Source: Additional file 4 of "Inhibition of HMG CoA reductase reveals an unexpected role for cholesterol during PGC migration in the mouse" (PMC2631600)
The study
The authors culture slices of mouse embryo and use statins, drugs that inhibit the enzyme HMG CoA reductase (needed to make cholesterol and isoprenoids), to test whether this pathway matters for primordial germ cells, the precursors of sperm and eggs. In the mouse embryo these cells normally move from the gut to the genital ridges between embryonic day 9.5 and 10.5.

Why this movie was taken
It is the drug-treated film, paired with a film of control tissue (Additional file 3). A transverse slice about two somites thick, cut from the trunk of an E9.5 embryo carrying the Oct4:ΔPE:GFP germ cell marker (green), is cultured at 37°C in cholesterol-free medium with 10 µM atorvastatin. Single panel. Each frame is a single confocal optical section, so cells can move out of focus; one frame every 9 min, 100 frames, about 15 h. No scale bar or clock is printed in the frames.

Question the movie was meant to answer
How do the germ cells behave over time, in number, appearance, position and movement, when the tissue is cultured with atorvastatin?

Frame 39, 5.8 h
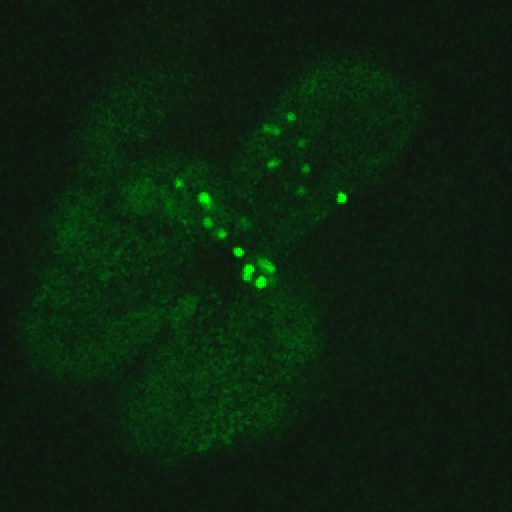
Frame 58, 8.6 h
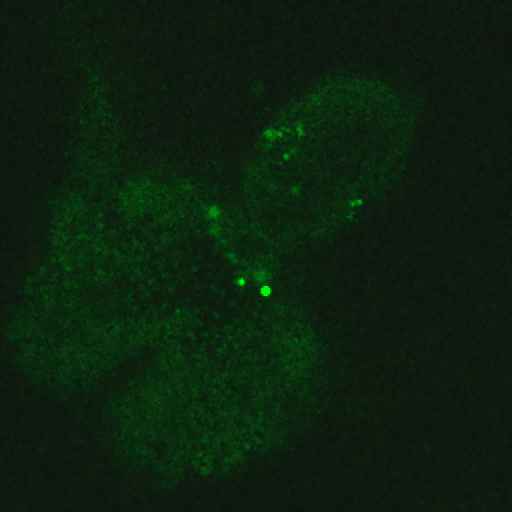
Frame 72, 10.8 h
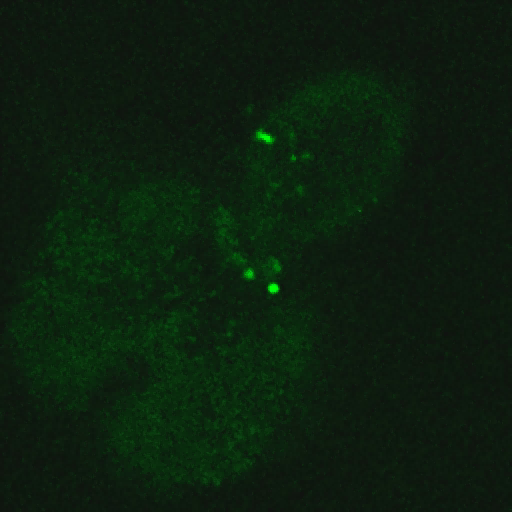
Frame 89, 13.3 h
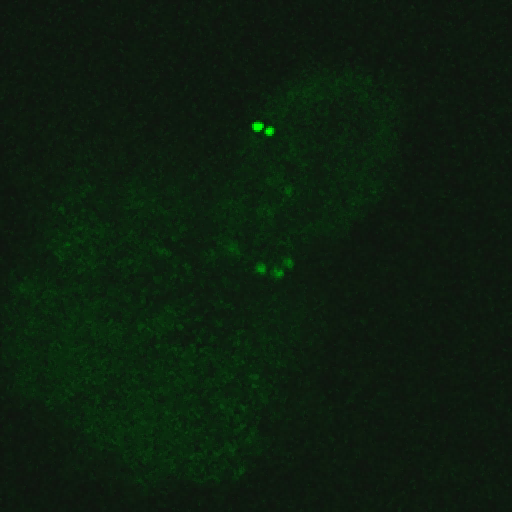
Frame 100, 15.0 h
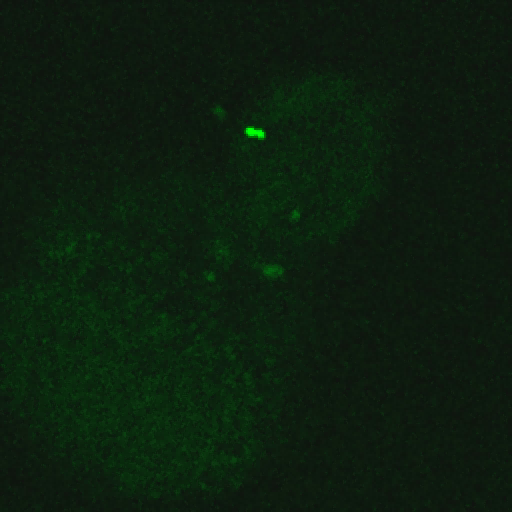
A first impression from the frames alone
A dim cell brightens and resolves into two lasting spheres while the rest of the population is disappearing. Seen: a dim body lying among specks at 8.6-8.9 h elongates and brightens from 9.4 h, is clearly two-part by 10.2-10.6 h, and is two smooth spheres by 11.5 h. These remain the brightest objects to 15.0 h, when most others are faint. Inference: possibilities are a late division completed under the drug, two abutting survivors moving into focus, or condensed dying cells that retain GFP. Their position on the lobe's free edge raises a further guess, that margin cells have better access to oxygen or medium, or have been squeezed to the surface. Persisting for over 3 h without breaking up is unlike the other lobe cells.

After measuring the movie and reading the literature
Late bright cell pair was probably there earlier
Two bright germ cells stand out at the edge of the gut late in the drug-treated film, but the dim body they come from was already there, and often looked two-part, hours earlier, so a new division is unlikely; why it brightened, perhaps by drifting back into focus, is not proven.

Most germ cells in this slice fade or fragment under atorvastatin, yet two round bright cells sit at the edge of the gut lobe at the end. The first reader saw them emerge from a dim body after about 9 h and listed a late division, refocusing survivors, or condensed dying cells. Nothing in the film tests focus, division or viability directly: there is one optical section, one colour and one such pair.

The description holds. The body brightens from about frame 62, is two spheres by frame 77, and its signal rises about threefold. At frames 91 and 100 these are the brightest objects.

The earlier history changes the meaning. A tracker follows the body from frame 37 to 100, and by eye it can be traced nearly to the start, with doubt where neighbours cross. It often looked two-part long before 9 h. A strict test for two separate, balanced spots passes in 14 of 20 frames at 26-45, against 2 of 112 frames of six other spots. It passes in only 3 of 16 frames at 46-61, and a clear waist appears in only some early frames, so one elongated cell remains possible. Even late, the two merge in projection at frames 93-96 and part again.

A division at 9-11.5 h therefore fits poorly: the two-part shape came first, separation is slow, and dividing does not triple the signal. A division near frame 25 is possible, and would be ordinary for cells that double in about 12.6 h.

Why the body dimmed and brightened is less certain. Drifting out of the plane and back is my first choice, at about 55%. Each final sphere is no brighter than the single cell seen early, and another sphere beside the lobe is sharp in one frame and faint in the next. The body is also broader when dim, but that test failed its control: a control cell fading from view did not broaden, and none of six reference spots showed the trend. Rounding or condensing cells that keep GFP stay at about 20%.

Large brightening also occurs in 5 of 47 long control tracks, so it does not need the drug. The control has no lasting gut-lobe cell, so a margin advantage is untested, and another margin cell breaks up here.

The paper does not describe the pair, but says cells leave focus and shows survivors at this dose. A z-stack would settle it.

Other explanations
1. Division at 9-11.5 h: about 8%. For: elongation then two similar spheres; the weak two-part score at 46-61 (3 of 16) leaves a single cell possible just before. Against: two-part shape in 14 of 20 frames hours earlier; resolution takes over 2 h (frames 62-77), slow for cleavage (established knowledge); signal triples.
2. Division near frames 24-26 (about 3.6 h), daughters later seen again: compatible with the best reading, perhaps 30% within it. For: total conserved (19,100 to 20,400) as one spot becomes halves of about 9,400; 0 of 14 frames two-part at 2-8 and 16-22, then 5 of 5. Against: a two-part shape at frames 9-10 reverted to one.
3. Rounding or condensing cells that keep GFP, perhaps dying: about 20%, raised because narrowing with brightening also fits this. For: smooth round shape; lobe neighbours fragment. Against: simple condensation conserves projected signal, though a thin section weakens that; neither sphere breaks up over about 23 frames. Viability unknown.
4. Rising GFP expression: about 8%. Not excluded.
5. Merging or attachment of a neighbour's fragments: about 4%. Specks (about 2 px sigma) touch the body at frames 55-61.
6. Gain, display or splice artefact: about 1%; corner background 23-26, frame differences steady.
Remainder about 4%: other. Margin protection concerns survival, not brightening, and is untested; a margin cell on the other side of the lobe breaks up at frames 43-49.

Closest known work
Nearest: PMC2631600 (source, opened): same film, partial survival, fragmentation and focus loss. Left as new: only the description of this one pair, not a finding about germ cells.
PMC3188585 (opened in part): mouse germ cell films tracking only cells that stay in focus; clumping with low motility without membrane-bound Steel factor. Differs: E7.5, no statin.
PMC5301161 (opened in part): doubling time 12.6 h after 9.5 dpc, so one division in 15 h would be ordinary. Differs: in vivo, no drug.
PMC12998503 (opened in part): shape change and protrusions of germ cells, including E9.5 hindgut explants, an alternative for the early elongated shapes. Differs: no drug.
PMC12629596 and PMC4413625: abstracts only.

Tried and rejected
Width as proof of focus: dropped, since 0 of 6 reference spots showed a significant narrowing with brightness and two went significantly the other way. Two-spot fit alone: dropped as unspecific, 71 of 112 reference frames, replaced by the joint test (2 of 112). Whole-field focus shift: rejected, ridge signal does not rise with the pair. Gain or splice: rejected. Division timed by signal conservation at frames 24-26: suggestive, undone by the similar shape at 9-10. Literature searches found no report of margin survival under statin.

